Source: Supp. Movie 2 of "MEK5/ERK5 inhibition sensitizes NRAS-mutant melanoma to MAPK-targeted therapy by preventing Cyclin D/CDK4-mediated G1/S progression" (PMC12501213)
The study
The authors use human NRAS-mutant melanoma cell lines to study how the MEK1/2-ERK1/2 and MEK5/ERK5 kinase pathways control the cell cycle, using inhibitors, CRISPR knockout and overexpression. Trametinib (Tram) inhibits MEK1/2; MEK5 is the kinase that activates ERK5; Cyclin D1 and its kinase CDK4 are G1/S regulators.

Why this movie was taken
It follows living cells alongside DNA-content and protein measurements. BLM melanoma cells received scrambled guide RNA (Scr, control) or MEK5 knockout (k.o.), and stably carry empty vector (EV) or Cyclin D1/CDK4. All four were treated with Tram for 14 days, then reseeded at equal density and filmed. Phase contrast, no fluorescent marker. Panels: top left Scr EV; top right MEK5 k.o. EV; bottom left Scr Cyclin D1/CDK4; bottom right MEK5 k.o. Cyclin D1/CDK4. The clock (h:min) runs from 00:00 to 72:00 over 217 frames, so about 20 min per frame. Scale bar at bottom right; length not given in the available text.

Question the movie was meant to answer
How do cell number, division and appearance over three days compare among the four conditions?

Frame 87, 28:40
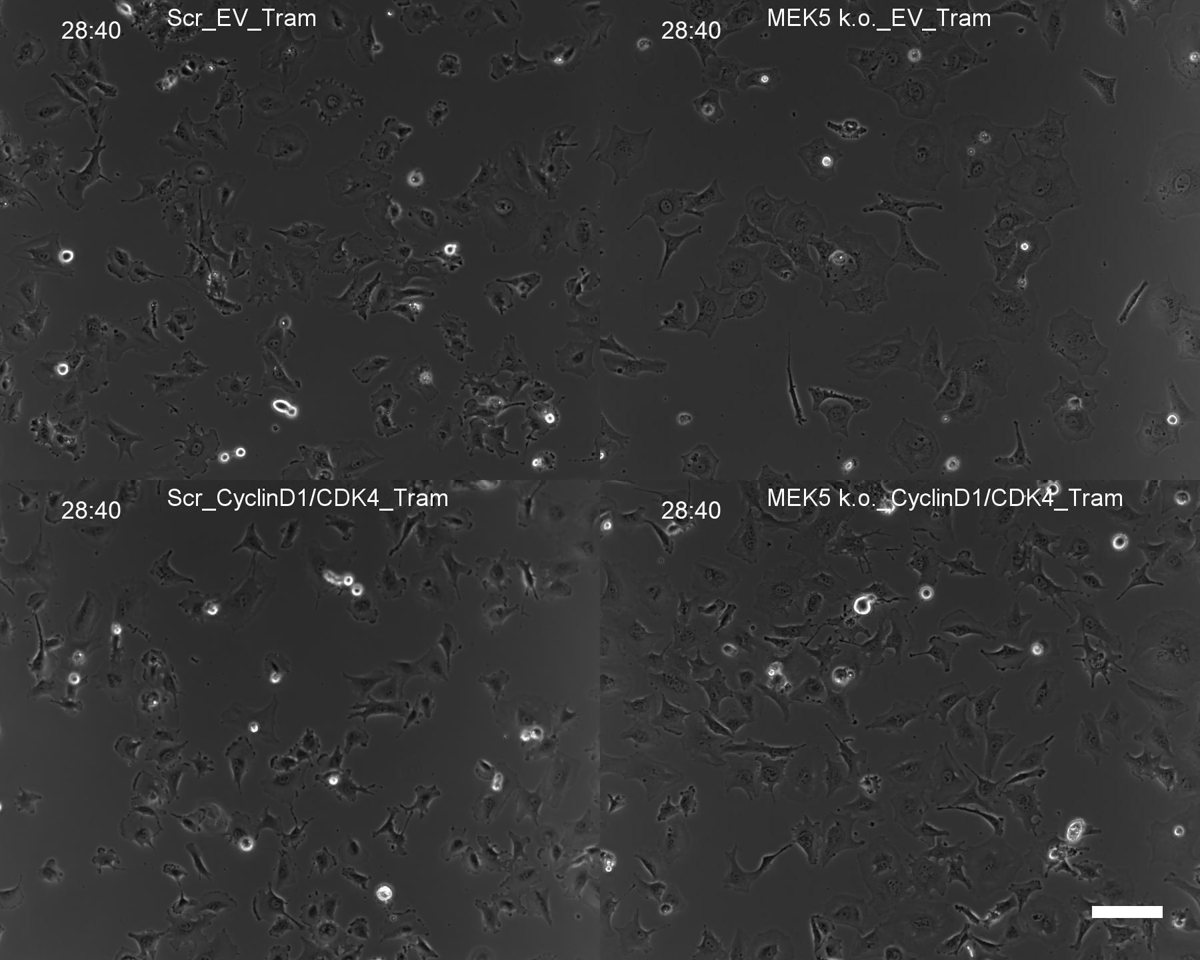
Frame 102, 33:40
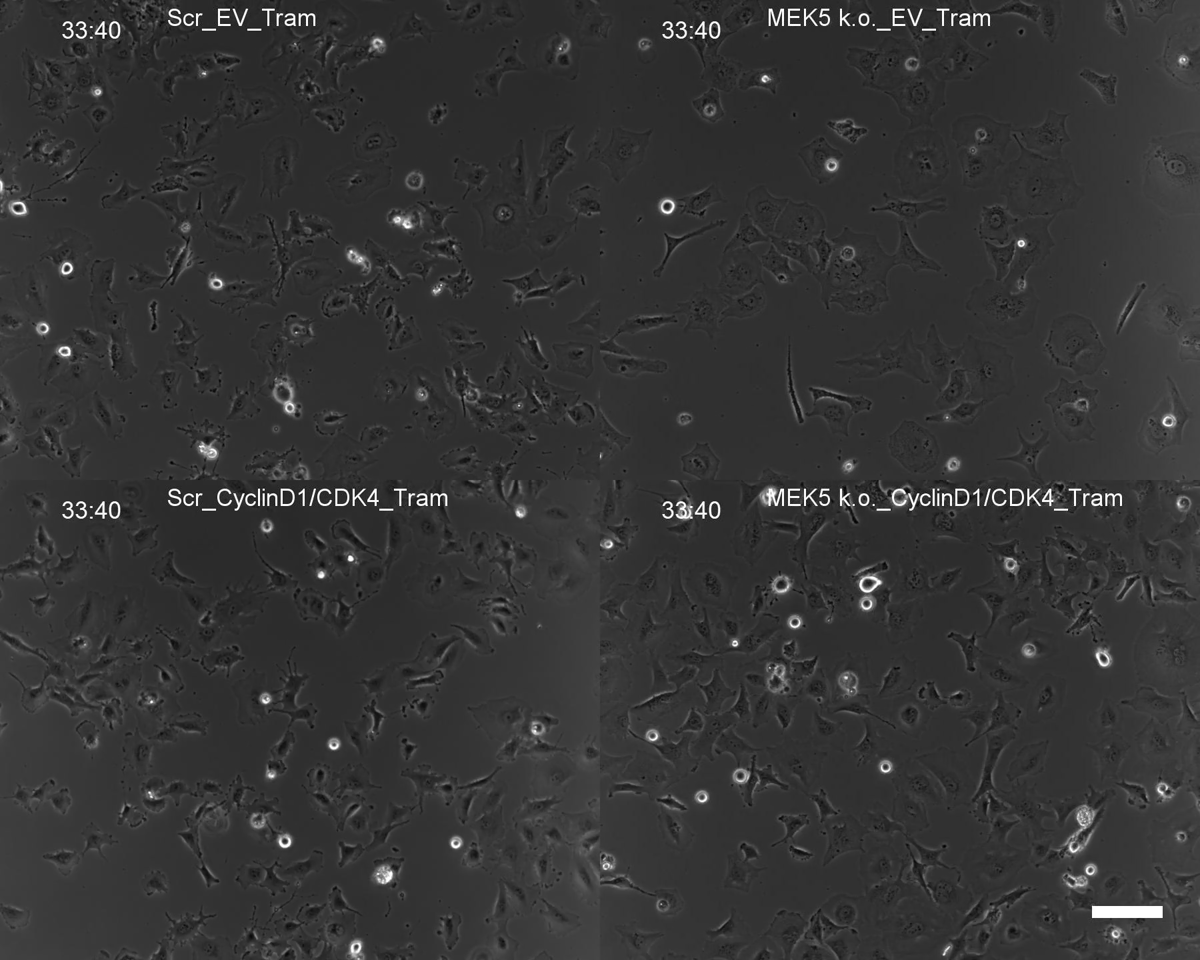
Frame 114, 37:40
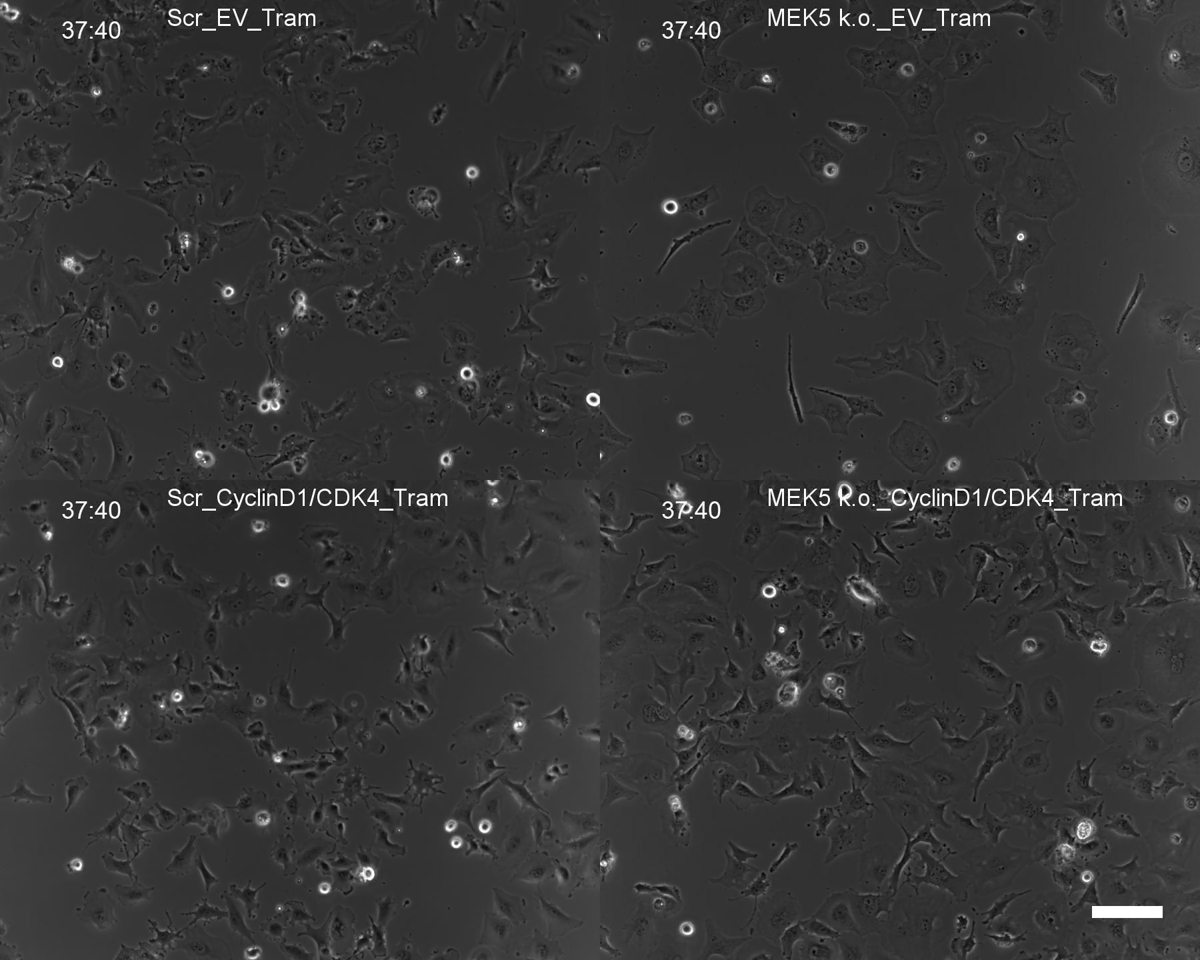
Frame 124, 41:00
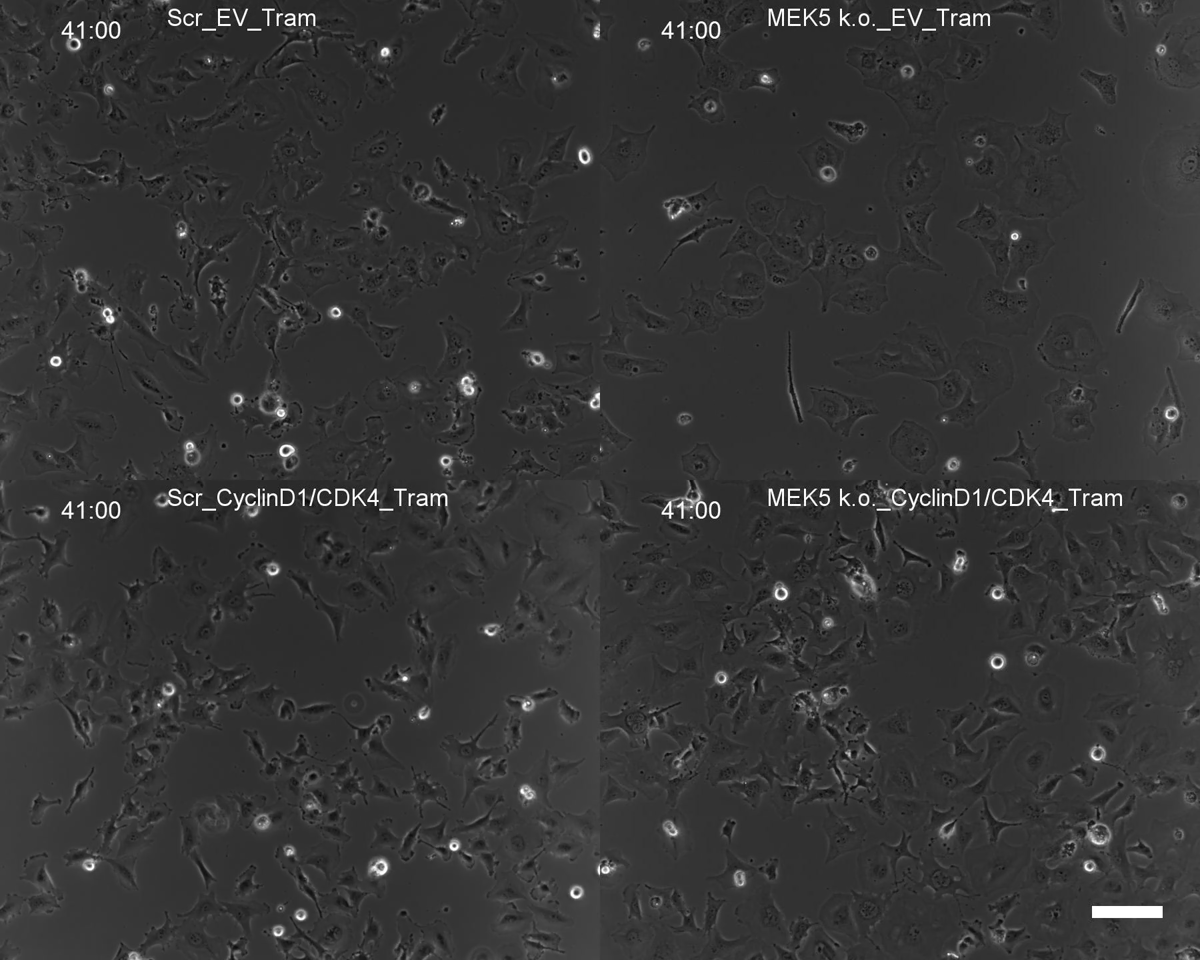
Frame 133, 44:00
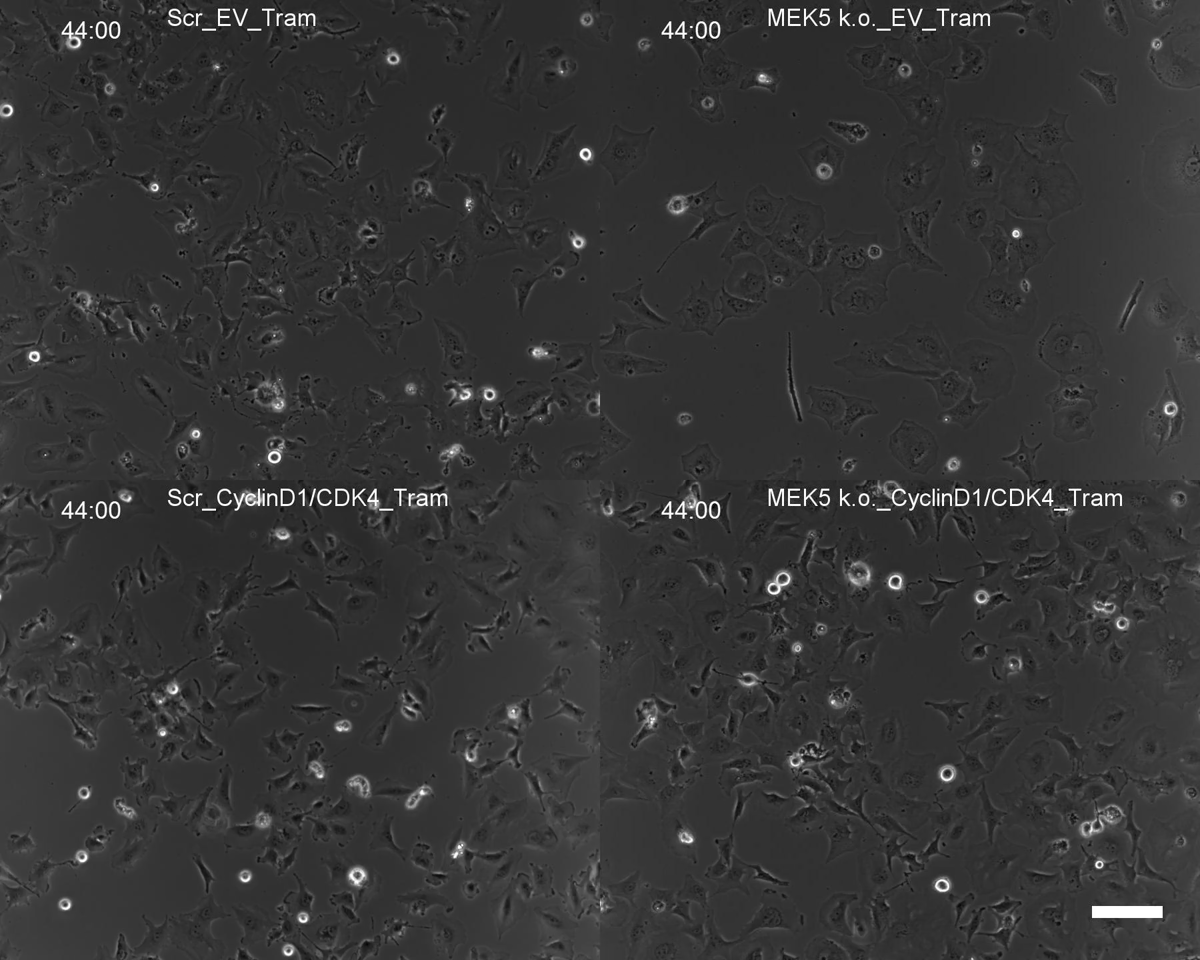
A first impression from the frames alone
Neighbours repeatedly round, and at least once divide, against one persistent dead-looking body. Seen: a cell rounds against this body at 27:40. Another migrates to it, rounds at 36:40 and splits by 37:40. Bright bodies cluster at about the same place near 41:00 and 59:20, and a pale round body is still there at 72:00. Inference: the dying cell may mark a local mitotic hot spot, through dying-cell signals, adhesion to the corpse or a clonal family of cycling cells. Known from other systems: dying cells can stimulate neighbours to proliferate. If that happened here, death of failed cells could feed drug escape. Clonal clustering is the strongest ordinary explanation, and it is not certain that the late body is the same one.

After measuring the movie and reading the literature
Dying melanoma cell does not attract extra divisions
A drug-treated melanoma cell that rounded up for twelve hours and then swelled, apparently dying, did have three neighbours round up against it (one clearly dividing), but across six panels of two movies brief cell roundings near long-lived round bodies were no commoner than local crowding predicts (201 seen, 191 expected).

Two limits first. There is no death dye or lineage marker, so death, clonality and mechanism are untested. And divisions touching a bright body are hard to detect automatically, so contact range is the weakest test.

In the control culture on trametinib, one cell rounds at 16:20, stays round for about twelve hours, blebs, and swells into a pale granular ball. Followed frame by frame, it is the same object to 72:00.

Three neighbours round against it. The first, at 27:40, shows no clean division. The second crawls to it, is round at about 37:40 and has split by 38:20-39:00. The third, at 52:20, probably divides. The bright cluster at 59:20 lies 70-140 um away, around a second body.

A mitotic hot spot is not supported. I compared brief roundings, most of which split when viewed as strips, with an expectation from cell-occupied area in the same frames. After the swelling, 6 of 70 lay within 60 px against 3.8 expected (P = 0.18). Contacts counted by hand were 3 against 1.36 (P = 0.16).

Across 128 long-lived body tracks in six panels of two movies, 201 roundings fell at 18-60 px against 191.1 expected (P = 0.25). This replaces my first counts, in which burnt-in label letters had been taken for bodies. The same error made an apparent contact excess in one panel (P = 0.004), which fell to 8 against 6.5 once labels were masked. A ring detector that finds all three focal contacts gave 32 against 43.4 over six panels, though some events are probably lost beside bright bodies. Relocating 10% of events gave z = 2.0-3.1, so a moderate effect would be seen.

Some results point the other way. Scr Cyclin D1/CDK4 had 55 against 43.9 (P = 0.06), but its sites were equally busy before the bodies appeared (47 against 34.9). In three other panels the sites became busier after the bodies appeared, about z = 2 when selected afterwards; over all six it is about 0.8.

The best explanation, about 85%, is chance contact in a culture that keeps cycling under drug (42% BrdU positive, Fig. 6C; Supp. Fig. 6C) and grows crowded. A well-wide soluble signal would escape this test.

The paper uses the movie only to show rescued proliferation, in the text and figures examined. Dying melanoma cells are already known to stimulate live ones in bulk culture (PMC5406388); this movie adds no evidence for a local version.

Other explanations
1. Local mitogen from dying cells (PGE2, inosine, HMGB1), about 5%. For: known in other systems; the after-the-fact before/after rise in three panels. Against: 201 against 191.1 overall. A signal reaching the whole well would be invisible here, and no inhibitor was tested.
2. Contact or adhesion effect, about 5%. For: 3 hand-counted contacts against 1.36 (P = 0.16). Against: a ring detector that does find all three focal contact events gives 32 seen against 43.4 over six panels at 12-30 px. That deficit probably includes events lost beside bright bodies (Scr EV 2 against 7.8, though 11 against 10.5 before the bodies), so this evidence is weak.
3. Clonal clustering of cycling cells, under 5%. Mitosis pairs in Scr EV are not above the density null: 38 vs 42.9, 97 vs 113.2, 77 vs 85.0, 211 vs 229.8 (before the label fix). Lineage was not traced.
4. A series of different live cells after f97, under 5%.
5. Artefact: the focal events are not one (no duplicated frames; several frames each). One apparent contact excess in Scr CycD1/CDK4 (18 against 8.6, P = 0.004) was mainly an artefact: at least 11 of 21 listed hits in the wider band were label text; after masking it is 8 against 6.5.

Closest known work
PMC5406388 (opened, passages), the nearest: dying B16F10 melanoma cells stimulate sparse live ones in culture, also across a transwell, via adenosine receptors. Same: dying melanoma cells and live homologous cells. Differs: bulk counts, UVB death, large excess of dead cells; no single-cell spatial effect. Nothing is left as new: the general idea is known and this movie does not show the local version.
PMC5248573 (opened, passages): live imaging of RAF/MEK-inhibited melanoma with death, arrest and slow division; no test of divisions near dead cells in the passages read.
Abstracts or openings only: PMC6400930, PMC5974346, PMC4670845, PMC11308913.

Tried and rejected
Focal-body counts at four radii and three periods; hand-counted contacts; all-body counts, superseded because label text leaked in and repeated with labels masked; ring detector for contact range; mitosis pair clustering; injection test. The body-diameter measurement failed and is not used.

